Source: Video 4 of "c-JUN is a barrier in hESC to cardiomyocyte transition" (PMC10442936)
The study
The authors turn hESC into cardiomyocytes in a flat culture on Matrigel, using small molecules that modulate WNT signalling (CHIR99021 on day 0, IWP2 on day 3), and test how c-JUN and histone modification affect the process.

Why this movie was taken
It shows a wild-type hESC culture at day 15 of the protocol, treated with KDMi (CPI-455, an inhibitor of the KDM5 histone demethylases; 5 µM in the paper's experiments). Which days the drug was present in this culture is not stated. The companion Video 3 shows wild-type cells without KDMi. This is a single transmitted-light view with no fluorescent marker; the blue and brown tones are not labels. The paper does not name the dark clumps or the clear rounded areas. The file has 102 frames; frame interval, total duration and scale are not given, and no clock or scale bar is visible.

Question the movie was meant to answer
What movement, if any, do the cells in this treated culture show at day 15, where in the field, how strong, and how regular?

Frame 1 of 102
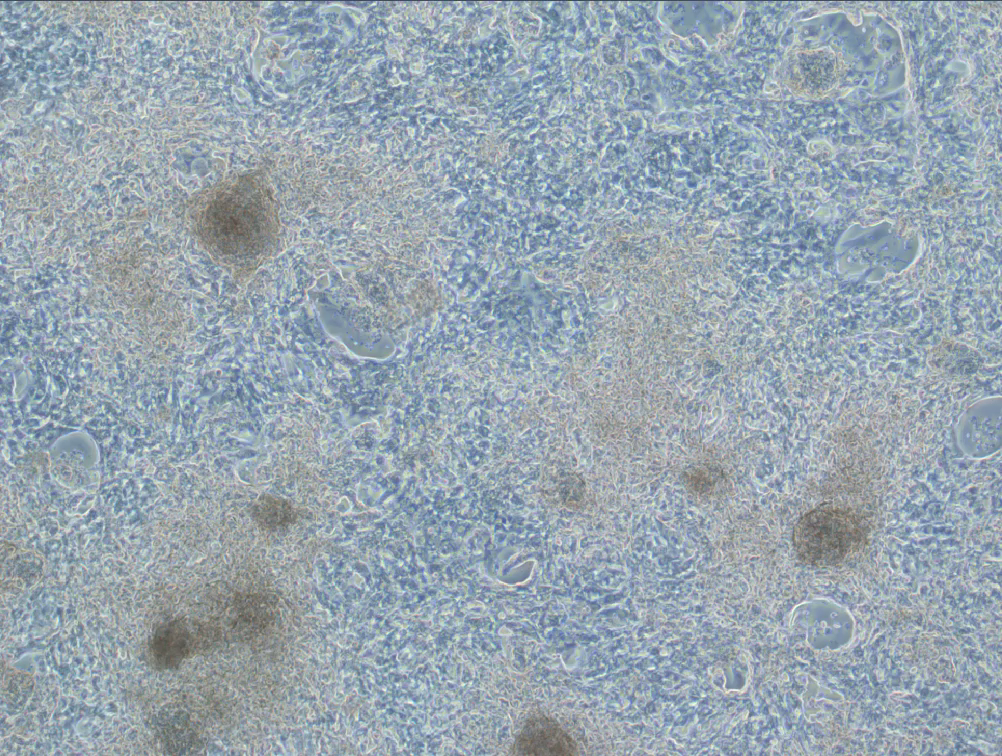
The culture is a sheet of cells two weeks into conversion from pluripotency toward heart muscle. In this kind of protocol, CHIR99021 activates WNT signalling and drives cells to mesoderm, then IWP2 blocks WNT secretion and favours cardiac fate. Successful cardiomyocytes usually beat by day 15: membrane depolarisation admits calcium, the sarcoplasmic reticulum releases more, sarcomeres shorten, and gap junctions carry the impulse to neighbours. CPI-455 inhibits the KDM5 enzymes that remove H3K4 methylation, a mark of active promoters, so it may change which genes the cells keep on. The movie tests whether this treated culture contracts, and whether it does so as one coupled sheet or in isolated patches.

The cells have survived and grown into a nearly confluent, uneven layer. Finely textured, denser areas grade into several dark mounds, where piled-up cells probably block and scatter light. Smooth-rimmed clear areas interrupt the layer; they could be gaps under tension or fluid-filled cysts, and some contain small cells or debris. Neither density nor mounding identifies cardiomyocytes, since non-cardiac cells also form such structures. One still frame cannot show beating; the evidence would be repeated, reversible displacement of mounds, sheet texture or clear-area rims.

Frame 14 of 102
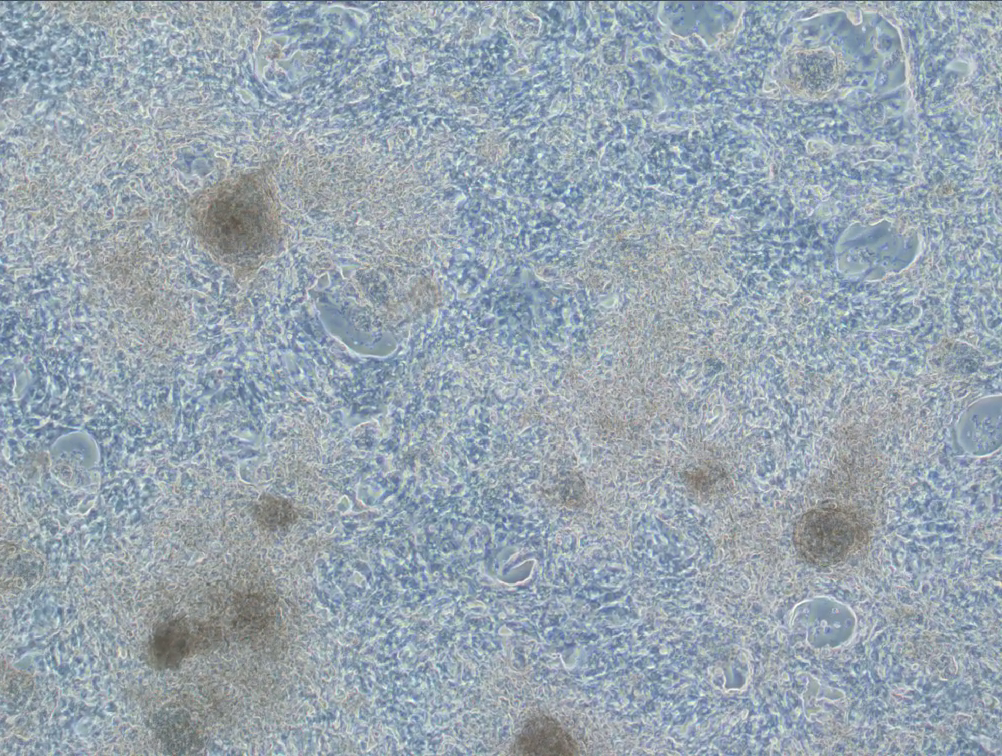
The sheet is already beating, and more than one part of it contracts. The large right-hand mound is carried outward and toward the top of the field at frames 3–4 and 6–7, then inward and slightly down at 8–9. Nearly the whole field is quiet at 10–11, probably the relaxed state, before a new pull leaves the mound up and out at frame 14. Such fast, fully reversed shifts suit sarcomeres shortening and releasing, and are too fast and reversible for migration.

The tissue between the upper-left mound and the upper-right clear areas moves most, by about 7% of the large right-hand mound's width, against about 3% for that mound. It swings toward the right, up and then left over frames 6–8, so different cells probably shorten in turn. The upper-left mound is drawn toward the centre with the up-and-out pulls. The lower-left mounds move least. The mounds and clear-area rims keep their form, so they are probably carried by the layer.

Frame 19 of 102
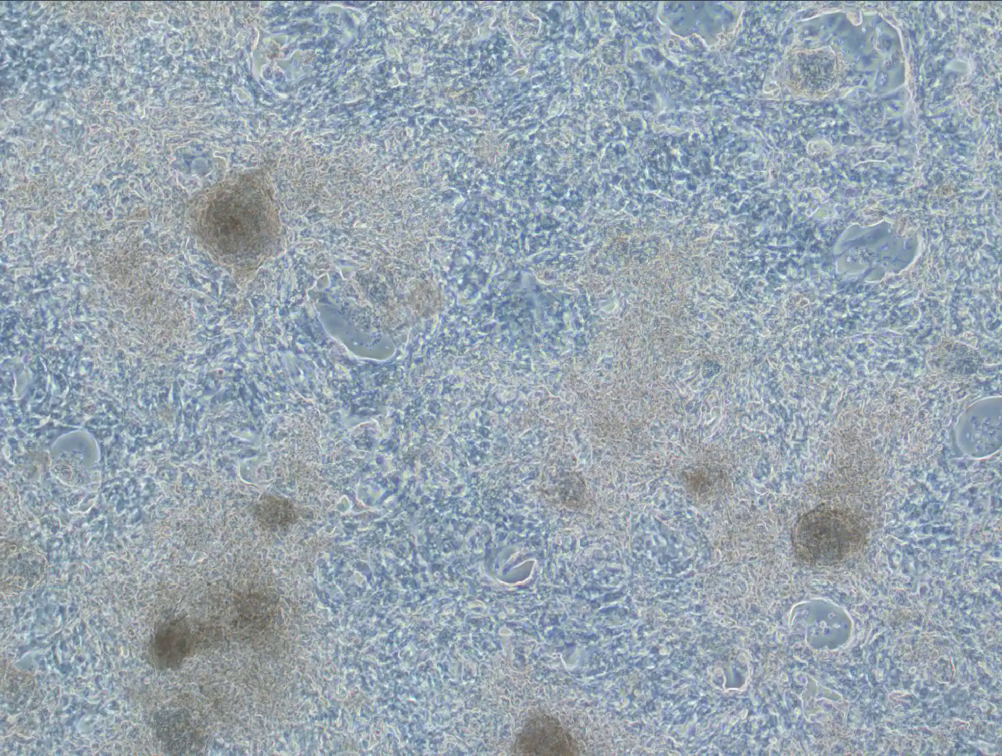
The sheet goes through two more pulls, first toward the top and then toward the centre-right. The large right-hand mound returns near rest at frame 15, is carried up and out at 16–17, and swings inward and slightly down at 18–19. The tissue is therefore active throughout, not resting between beats.

The upper-centre tissue again swings right, up and left over frames 16–18, as at 6–8. A contraction that crosses the tissue from cell to cell, probably through gap junctions, would drag it in this order. Just to the right of the upper-left mound the sheet is squeezed most near frame 18, losing about 3% of its area. By frame 19 the dense patch above the smaller right-hand mound is squeezed too, so the inward shift of the large mound is probably a local contraction of that patch.

The upper-left mound moves back out, toward the centre at 17 and out again. The lower-left mounds move only about 1% of the large mound's width.

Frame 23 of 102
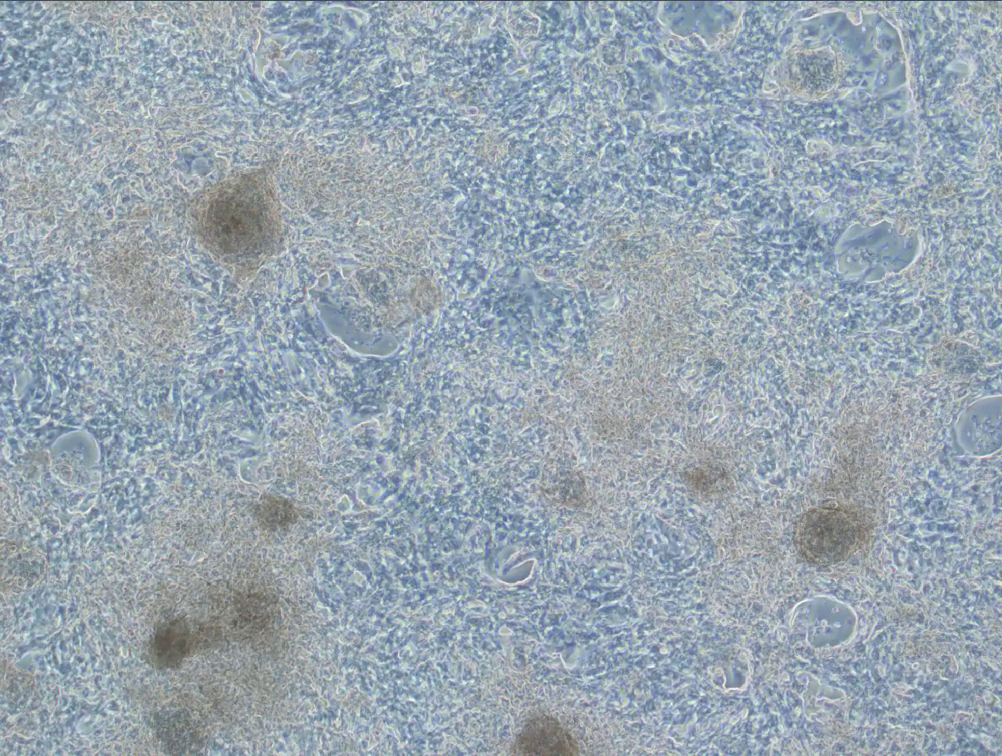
The cells in the centre-right patch relax, and a new contraction then pulls the sheet the other way. The large right-hand mound returns to its resting position by frame 20 and stays there through 21, as expected when calcium is cleared and the stretched layer recoils. By frame 23 it lies well beyond rest, outward and toward the top of the field. Elastic recoil alone would stop near rest, so the last part is probably active pulling by other cells.

The smaller right-hand mound first dips at frame 22 and then rises, so the lower tissue seems to tighten just before the upper tissue. The area just right of the upper-left mound is compressed again at 23, the upper-left mound is drawn toward the centre, and the right-edge clear area rises. The same pulls appeared ten frames earlier, at 12–13, which suggests a repeating sequence. The lower-left mounds move little.

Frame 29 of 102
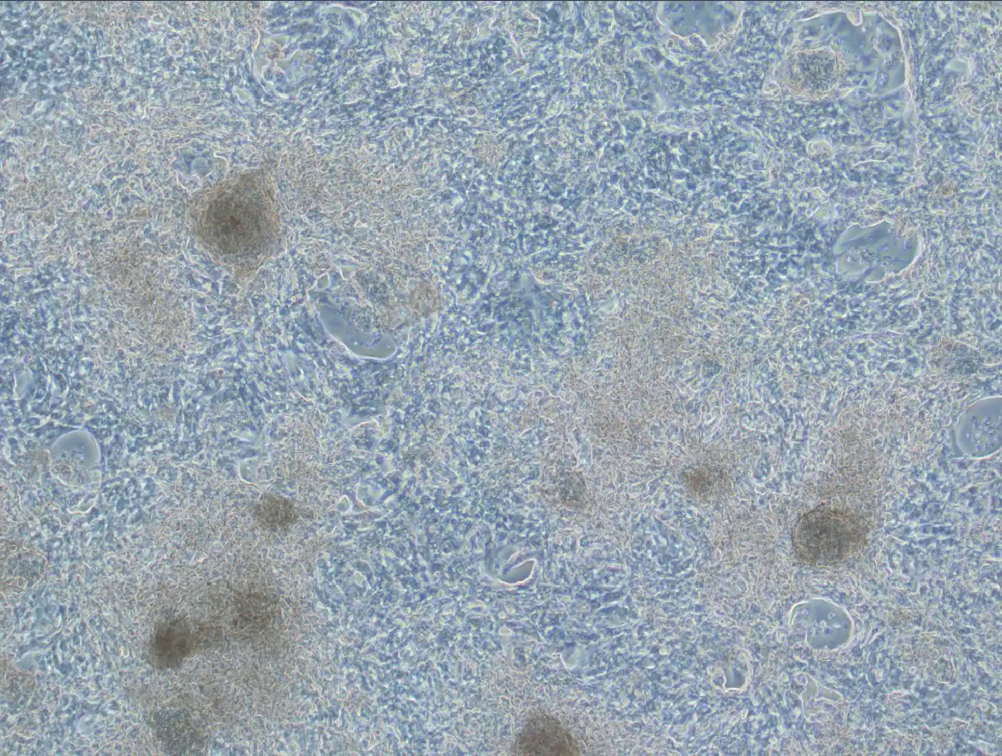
The ten-frame sequence repeats, so the beating is organised and not a set of single twitches. The large right-hand mound eases toward rest at frame 25, is carried up and out at 26, and swings inward and slightly down at 28–29. These pulls match those at 16–17 and 18–19. The interval contains a full extra pull and is not a rest followed by one beat.

The upper-centre tissue sweeps up and then left over frames 26–28, by up to about 7% of the large mound's width, and ends squeezed beside the upper-left mound. The patch above the smaller right-hand mound is squeezed at 29. Two areas therefore shorten one after the other, and the large mound is tugged toward whichever is active.

The upper-left mound stays drawn toward the centre until about frame 27 and is partly released by 29. The lower-left mounds show small tugs near 26 and 29. Coupled cardiomyocytes firing in a fixed order are the likely cause.

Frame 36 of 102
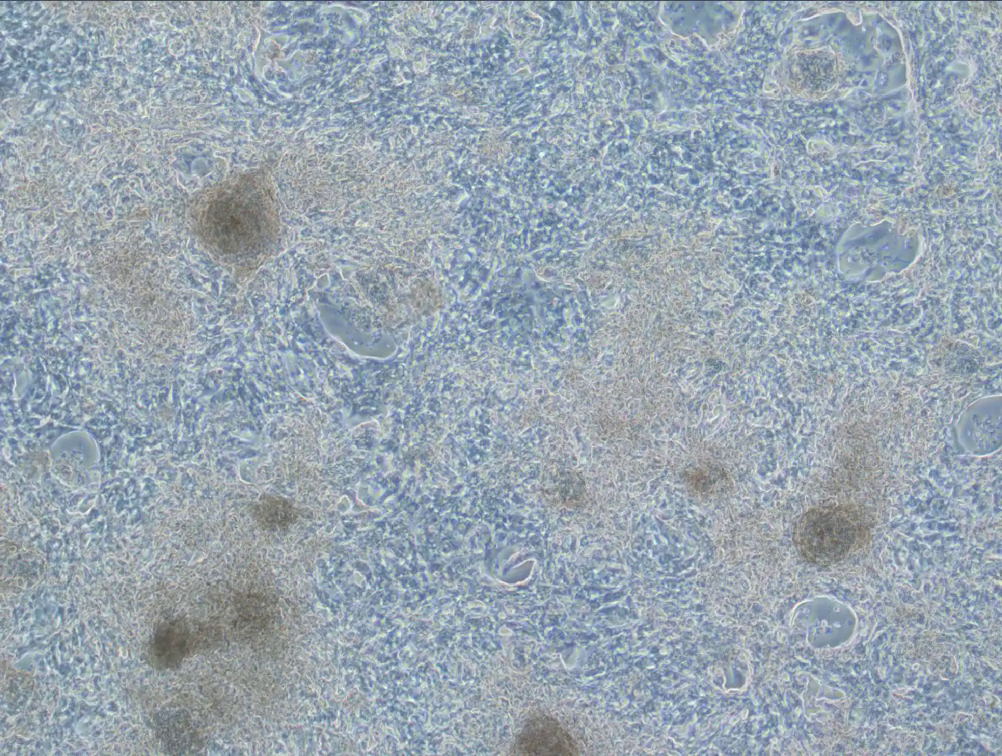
The sheet relaxes and then contracts twice more, so frame 36 shows a pulled state and not rest. The large right-hand mound is back at rest by frames 30–31, goes up and out at 32–33, returns and drops at 35, and is carried up and out again at 36. The smaller right-hand mound drops by about 2% of the large mound's width at 35, when the sheet below it is squeezed.

The upper-left mound is drawn toward the centre at 33, released at 35 and drawn in again at 36, in step with the up-and-out pulls. Cells between it and the top of the sheet are therefore probably contracting.

The lower-left sheet shows the simplest rhythm. It is tugged toward the centre near frames 29, 32 and 35, as it was at 13, 16 and 19, or about every 3.3 frames. Three such tugs fit each ten-frame sequence, so the cells probably fire three times per sequence, with other regions answering differently each time.

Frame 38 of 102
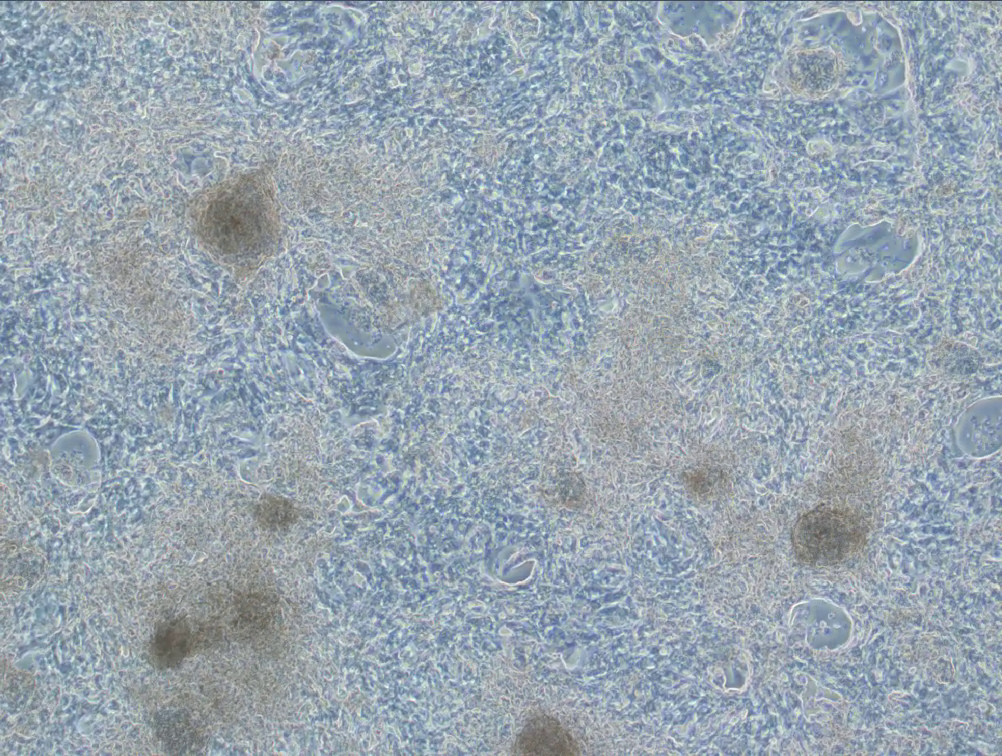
Contraction passes from the upper tissue to the centre-right patch. The large right-hand mound starts up and out at frame 36, crosses about half the distance by 37, and by 38 lies inward and slightly below rest. Neither step is quiet. The upper-centre tissue swings left in the same two steps and is squeezed beside the upper-left mound at about 37. The patch above the smaller right-hand mound, stretched during the upward pull, is then squeezed by 38.

This handover suits an impulse that reaches the two areas at different times, so that each pulls on the other through the sheet. The shared centre of the inward pull lies above the smaller mound. That mound drops and moves inward, and the upper-right clear area shifts slightly inward.

The inward pull comes about ten frames after the one at 28–29. The lower-left sheet is tugged toward the centre at 38 as well, although its mounds move only about 1% of the large mound's width.

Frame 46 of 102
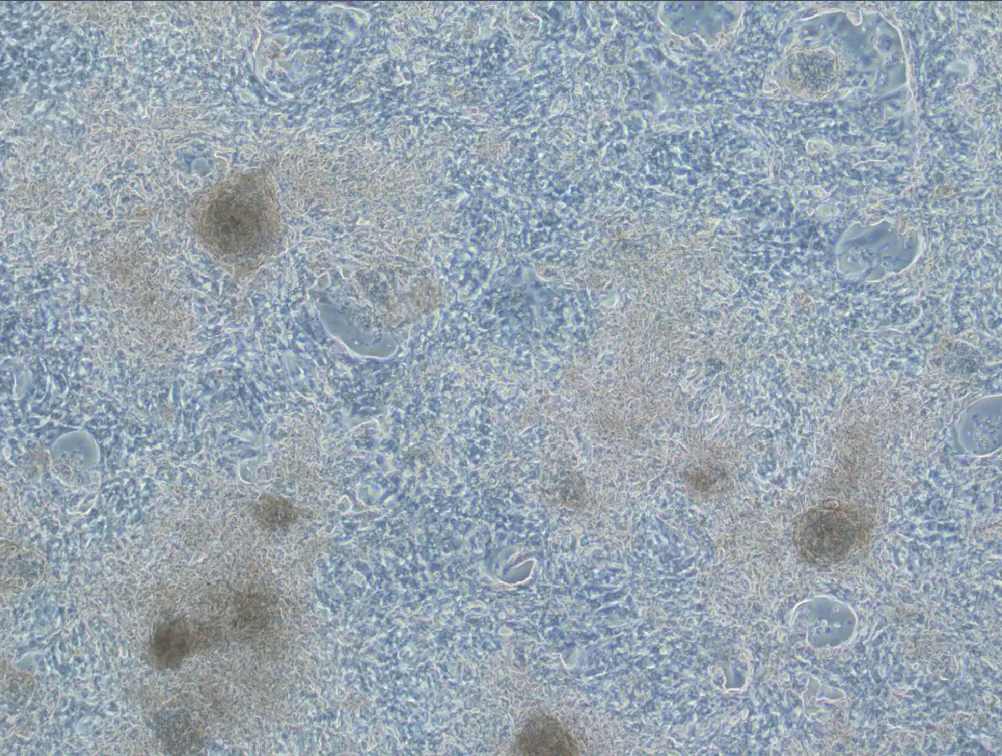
The centre-right patch holds its contraction through frame 39 and relaxes by 40, after which the sheet contracts twice more. The large right-hand mound is carried up and out at 41–43, eases at 44, drops at 45 and is up and out again at 46. Frame 46 is therefore another pulled state, not a quiet return to rest.

The drop at 45 coincides with squeezing of the sheet below the smaller right-hand mound and a tug in the lower-left sheet. One frame later the upper tissue is squeezed and lifts the right-hand side. The lower cells therefore probably shorten just before the upper ones within the same beat.

The upper-left mound moves toward the centre at 42–43 and again at 46. Across the field it travels the same way as the large right-hand mound, so both are probably drawn toward contracting tissue above and between them or toward the right edge. A single pull shared by both mounds explains this more simply than opposed motion.

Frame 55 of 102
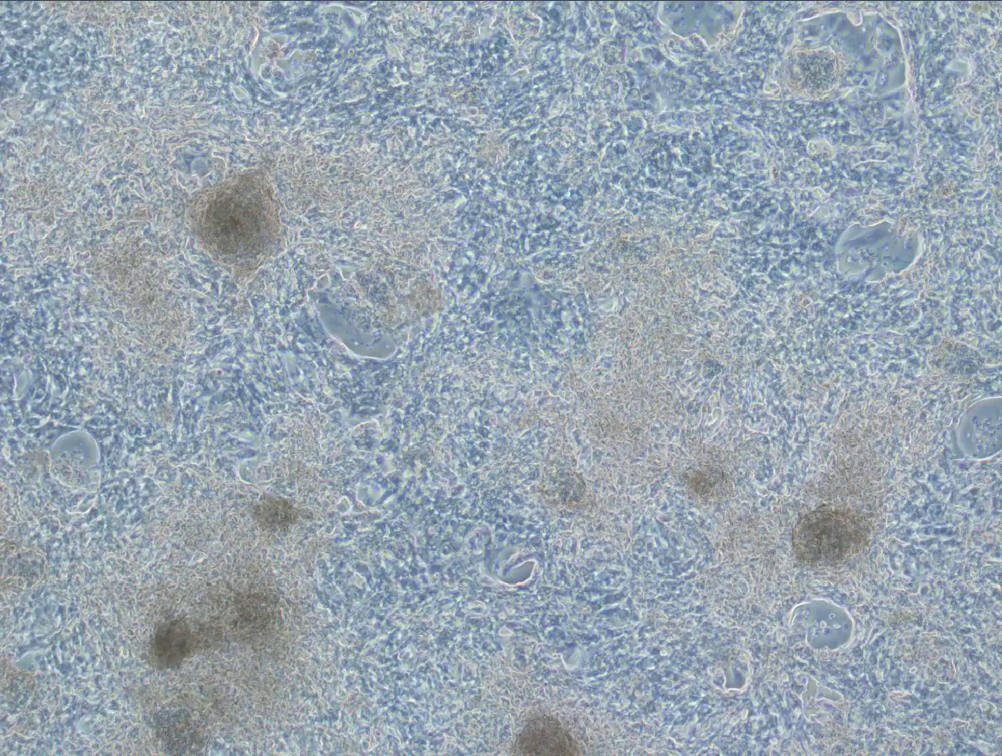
The cells beat three times here, and the inward beat due near frames 47–48 arrives on time. The large right-hand mound moves inward and slightly down at 48, rests at 50, goes up and out at 52–53, and lies below rest at 55. Frame 55 is mainly a downward pull: the sheet below the smaller right-hand mound is squeezed, while the lower-left sheet is tugged toward the centre.

The regions answer at different ratios. The lower-left sheet is tugged near 45, 48, 52 and 55, about every 3.3 frames. The area just right of the upper-left mound is squeezed at 47 and 53, and before that at 37 and 43, so it answers two beats of every three. It follows the first by about one frame and the second by about two, then misses the third. Lengthening delay before a missed beat suits cells that have not recovered when the next impulse arrives. That is a guess, since no voltage or calcium is recorded.

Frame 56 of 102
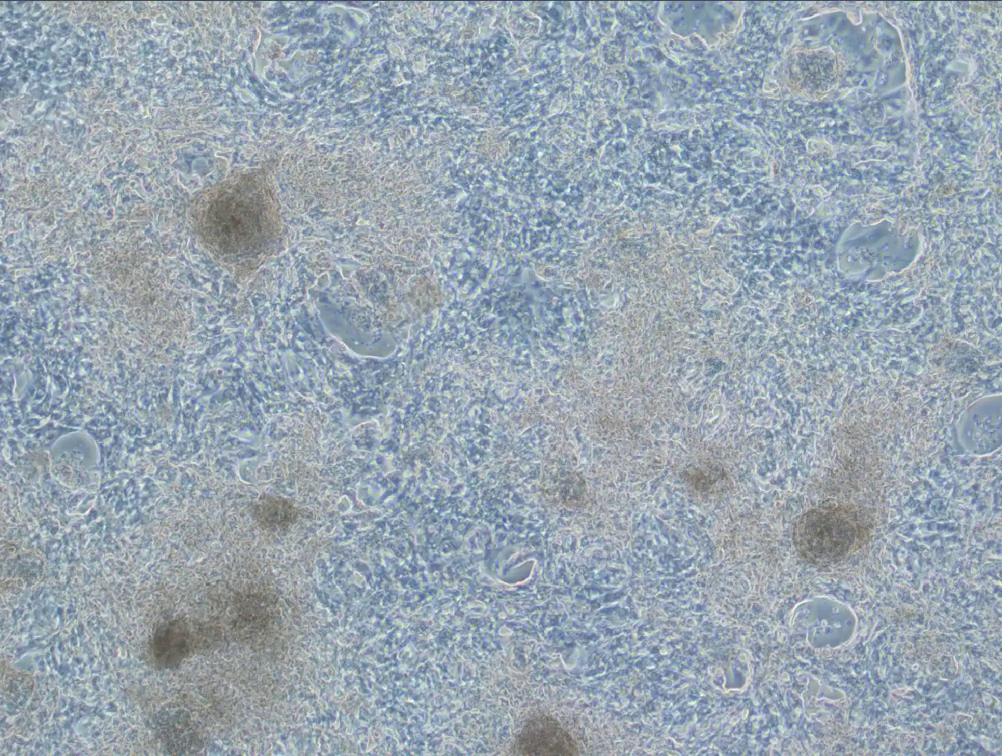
The lower cells let go and the upper cells contract within one frame step. The large right-hand mound moves from below rest to well beyond it, outward and toward the top of the field, by about 4% of its width. Because it passes through the resting position, this is a second pull following the first, and not only recoil.

The upper-centre tissue rises by a larger distance, about 5–6% of the mound's width, and is squeezed along the top of the sheet. The upper-left mound is drawn toward the centre, the smaller right-hand mound and the right-edge clear area rise, and the lower-left mounds shift slightly back outward. Nearly the whole field therefore takes part, in different directions.

A dip followed by an upward pull also occurred at 45–46 and 35–36. An impulse that reaches the lower cells first and the upper cells about one frame later would produce it. This is the expected second beat of the ten-frame sequence, so it does not show irregular firing.

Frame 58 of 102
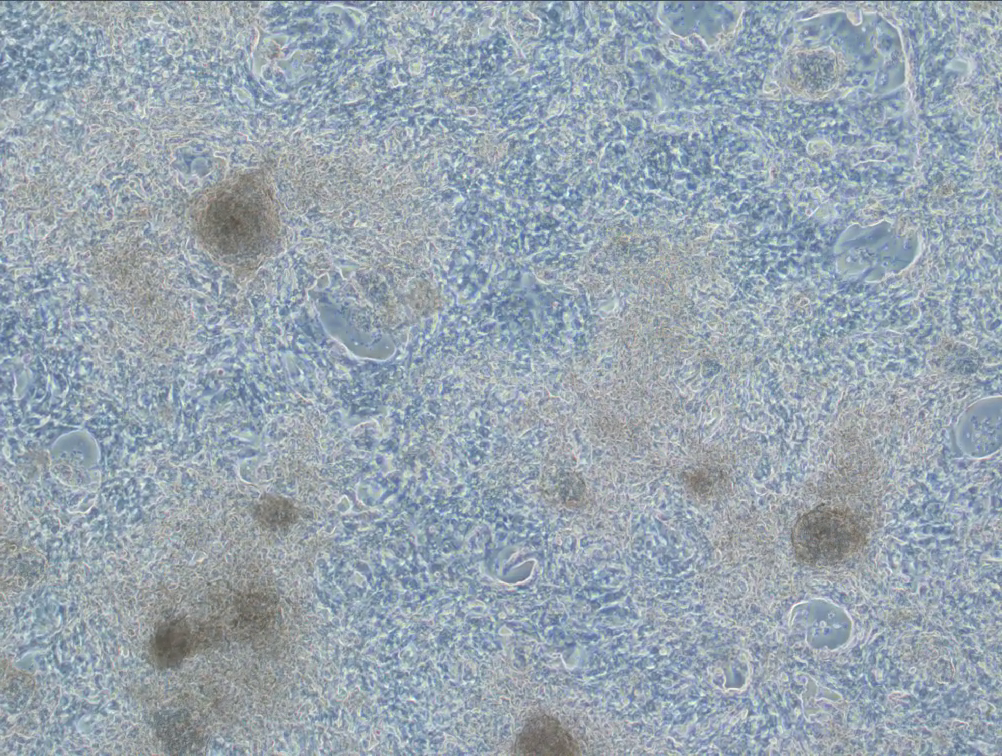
The upper cells release while the centre-right patch contracts. The large right-hand mound is already moving inward in the first step and by frame 58 lies inward and slightly below rest, as at 48 and 38. The upper-centre tissue swings left through frame 57 and is squeezed beside the upper-left mound, after which the patch above the smaller right-hand mound is squeezed at 58. The order is the one seen at 36–38.

The smaller right-hand mound drops and moves inward, the right-edge clear area shifts inward and down, and the upper-right clear area moves slightly inward. The upper-left mound stays drawn toward the centre at 57 and is released at 58. The lower-left sheet is tugged toward the centre at 58. Attached tissue is probably dragged by successive local contractions and not by one twitch of the whole sheet.

The inward pulls near 38, 48 and 58 are evenly spaced, so the main sequence is steady.

